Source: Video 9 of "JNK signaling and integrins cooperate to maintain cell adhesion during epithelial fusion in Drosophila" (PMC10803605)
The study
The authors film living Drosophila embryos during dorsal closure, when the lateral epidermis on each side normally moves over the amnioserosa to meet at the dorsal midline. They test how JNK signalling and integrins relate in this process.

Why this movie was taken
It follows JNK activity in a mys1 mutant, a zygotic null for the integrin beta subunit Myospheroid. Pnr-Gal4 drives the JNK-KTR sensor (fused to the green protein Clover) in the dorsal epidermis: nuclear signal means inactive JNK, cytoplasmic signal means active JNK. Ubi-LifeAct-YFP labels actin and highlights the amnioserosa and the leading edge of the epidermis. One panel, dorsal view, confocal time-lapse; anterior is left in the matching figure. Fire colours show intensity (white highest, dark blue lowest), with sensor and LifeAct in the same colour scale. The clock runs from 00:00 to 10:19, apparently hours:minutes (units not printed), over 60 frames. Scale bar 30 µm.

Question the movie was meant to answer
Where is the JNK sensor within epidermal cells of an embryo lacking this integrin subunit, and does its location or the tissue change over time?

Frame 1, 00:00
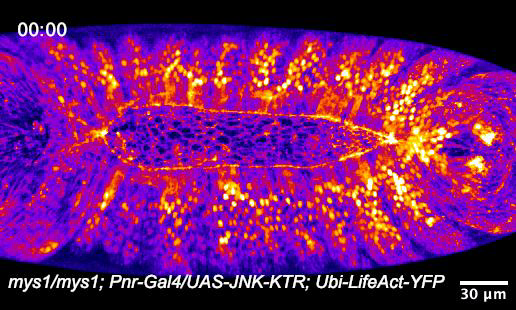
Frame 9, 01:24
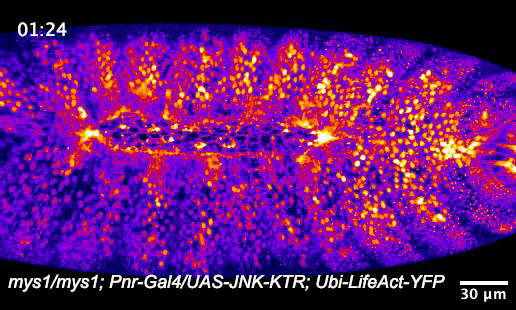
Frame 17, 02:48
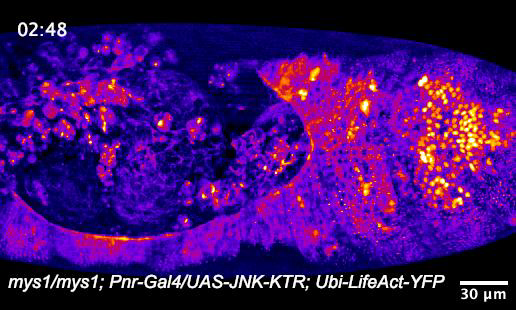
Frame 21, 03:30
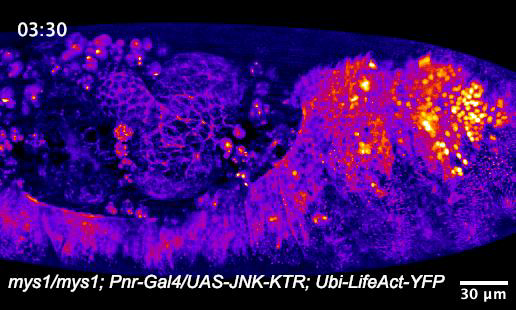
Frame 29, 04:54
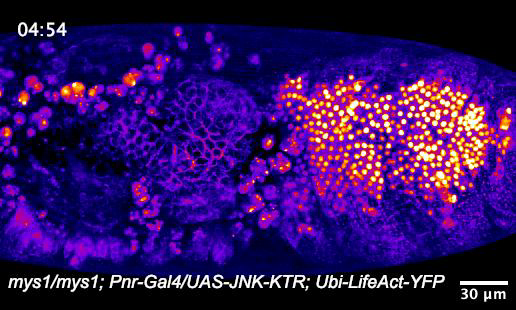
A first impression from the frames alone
JNK sensor leaves nuclei on both flanks as only one flank visibly tears. Seen: distinct nuclear spots give way to diffuse, streaky signal on the torn flank and on the opposite flank between about 01:45 and 02:06, before an obvious gap opens on the second flank. Known: nuclear exit of JNK-KTR reports JNK activity, and wounds can activate JNK locally. Inference: a tissue-wide loss of tension or a diffusible wound signal could switch on JNK without local detachment. The change is fast and broad compared with the leading-edge JNK expected in closure. Bunching and focus are real alternatives.

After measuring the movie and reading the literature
JNK sensor's nuclear pattern fades beyond torn side
In one fly embryo lacking an integrin, the bright nuclei of a sensor for the stress enzyme JNK faded on both sides of the back within about half an hour of one side tearing open, although true exit from nuclei could be made out only in part of the tissue further back.

The tests that would settle this cannot be run on the film: there is no nuclear marker, no z-stack, no phospho-dead sensor and no second mutant embryo. The one available test for nuclear exclusion did not show it in the flanks: dark pits dominate in at most 2 of 6 lower bins and 1 of 4 upper bins.

What is seen is a rapid loss of the spotted nuclear pattern. As the amnioserosa parts from the epidermis, a gap is clear on the upper margin at frame 10 and large at frame 12. The lower cable is continuous at frame 12, interrupted at 13 and open at 14. Contrast falls in 6 of 6 lower bins and 4 of 4 upper bins; 5 of 6 lower bins have half-dropped by frame 12. Twelve wild-type bins show nothing as steep as most of the mutant ones. The lead over the lower gap is only one or two frames, so early hidden detachment remains possible.

Crumpling in the plane does not explain the size of the drop, and the least shortened part of the flank falls too. A blur of 1.5-2 pixels would, and an imperfect sharp-puncta count also falls. The flank change is therefore real in the image but not proven to be sensor leaving nuclei.

Further back the case is stronger. At frames 16-22 part of the fused epidermis shows dark nuclei in bright cytoplasm, beside cells with bright nuclei, and they refill by frames 25-28. Of 18 posterior bins, 15 respond and the 3 hindmost do not; onset tends to be later and recovery earlier further back (rho 0.68 and -0.56). Neighbouring bins in one embryo are not independent, and no band is monotonic.

Cause is untested. Lost tension or a spreading signal would fit. Whether the sensor reads JNK is open: it is also cytoplasmic in hep1, mutant for the JNK kinase, and puc expression falls rather than spreads in mys1. The authors invoke lost Puc feedback.

The source paper already states the main result: epidermal cells activate JNK as the amnioserosa detaches and later switch off, and Fig. 4J shows both flanks diffuse. In cultured cells, integrin loss is known to raise a JNK sensor, and fly wound responses usually reach a few cell rows. Only the order in space and time is left as new, in one embryo. I score it as reported in the source, with a small unreported detail worth one repeat with a nuclear marker.

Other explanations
1. BUNCHING OR FOLDING as main cause in the flanks (about 20%). For: lower flank at x 220-300 shortens by about a quarter; no clear dark nuclei in the flanks. Against: planar compression of frame 10 by 10-40% gives 0.178-0.165 against a measured 0.11; the barely shortened anterior part (x 60-180) falls 0.188 to 0.131. Three-dimensional folding is untested.
2. FOCUS OR MOTION BLUR as main cause in the flanks (about 20%). For: a 1.5-2 px blur reproduces the flank values; the automatic puncta count falls 277 to 96 (frames 10-13), though it probably also counts nuclear texture; blurred data also push the pit/peak ratio above 1 in some bins. Against: sharp puncta and cable remain nearby; images compile 20-30 sections.
3. LOWER FLANK ALREADY DETACHING at frame 12-13 (about 30%). For: margin interrupted at 13, 10.5-min sampling. Against: continuous cable at 12, when 5 of 6 lower bins are already at half-drop. It would remove 'before its own tear'.
4. SENSOR EXPORT WITHOUT JNK ACTIVITY (other kinase, osmotic or transport change; about 40%, can combine with the main reading). For: sensor also cytoplasmic in hep1, a JNK-kinase mutant (Fig. 4E,F), and puc reporters fall in mys1. Against: the authors explain both by lost Puc feedback. No specificity control found.
5. DYING CELLS LEAKING SENSOR (about 5%). For: widespread death in mys1 embryos (Supplementary Fig. 3). Against: posterior nuclei refill.

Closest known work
NEAREST: PMC10803605 (source, opened): same embryo, same epidermis-wide sensor change on detachment, and later switch-off. Left as new: only the timing and spatial order (lower flank by frame 12 before its first gap; later onset and earlier recovery further back), in one embryo.
PMC3236745 (opened, passages): in cultured S2R+ cells a JNK FRET sensor rises when Mys is knocked down, and stretch then adds nothing. Same theme of integrin loss raising JNK; differs in system, and argues against integrin-mediated stretch sensing here.
PMC479041 (opened, passages): larval wounds induce puc/msn reporters 3-7 cells out by hours. Local and transcriptional.
PMC3248467 (opened, passages): embryonic wound reporters reach 5-10 cells, or most of the epidermis in Flotillin-2 mutants or after trypsin or peroxide. Global response, but not a JNK readout; the reporter zone is normal in bsk mutants.
PMC3629559 (abstract only): wound calcium flash crossing several cell rows.
No fly JNK-KTR wave was found in 8 searches, which cover open titles and abstracts only.

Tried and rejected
Skewness kymographs: dominated by isolated bright cells. Counts of peaks and pits: dropped as evidence, because pits also outnumber peaks in frames with plainly bright nuclei (39/50 at frame 32, x 340-380). Pit/peak amplitude: behaves in wild type (2 of 72) but is also raised by blur, and does not show exclusion in the flanks. Puncta count: cannot separate actin from nuclear texture. Optical flow: output cut off. My earlier front speed of about 1 um/min is withdrawn, since onset is not monotonic in any band. Upper-flank values after frame 13 and lower-flank values after 16 discarded because holes enter the boxes.

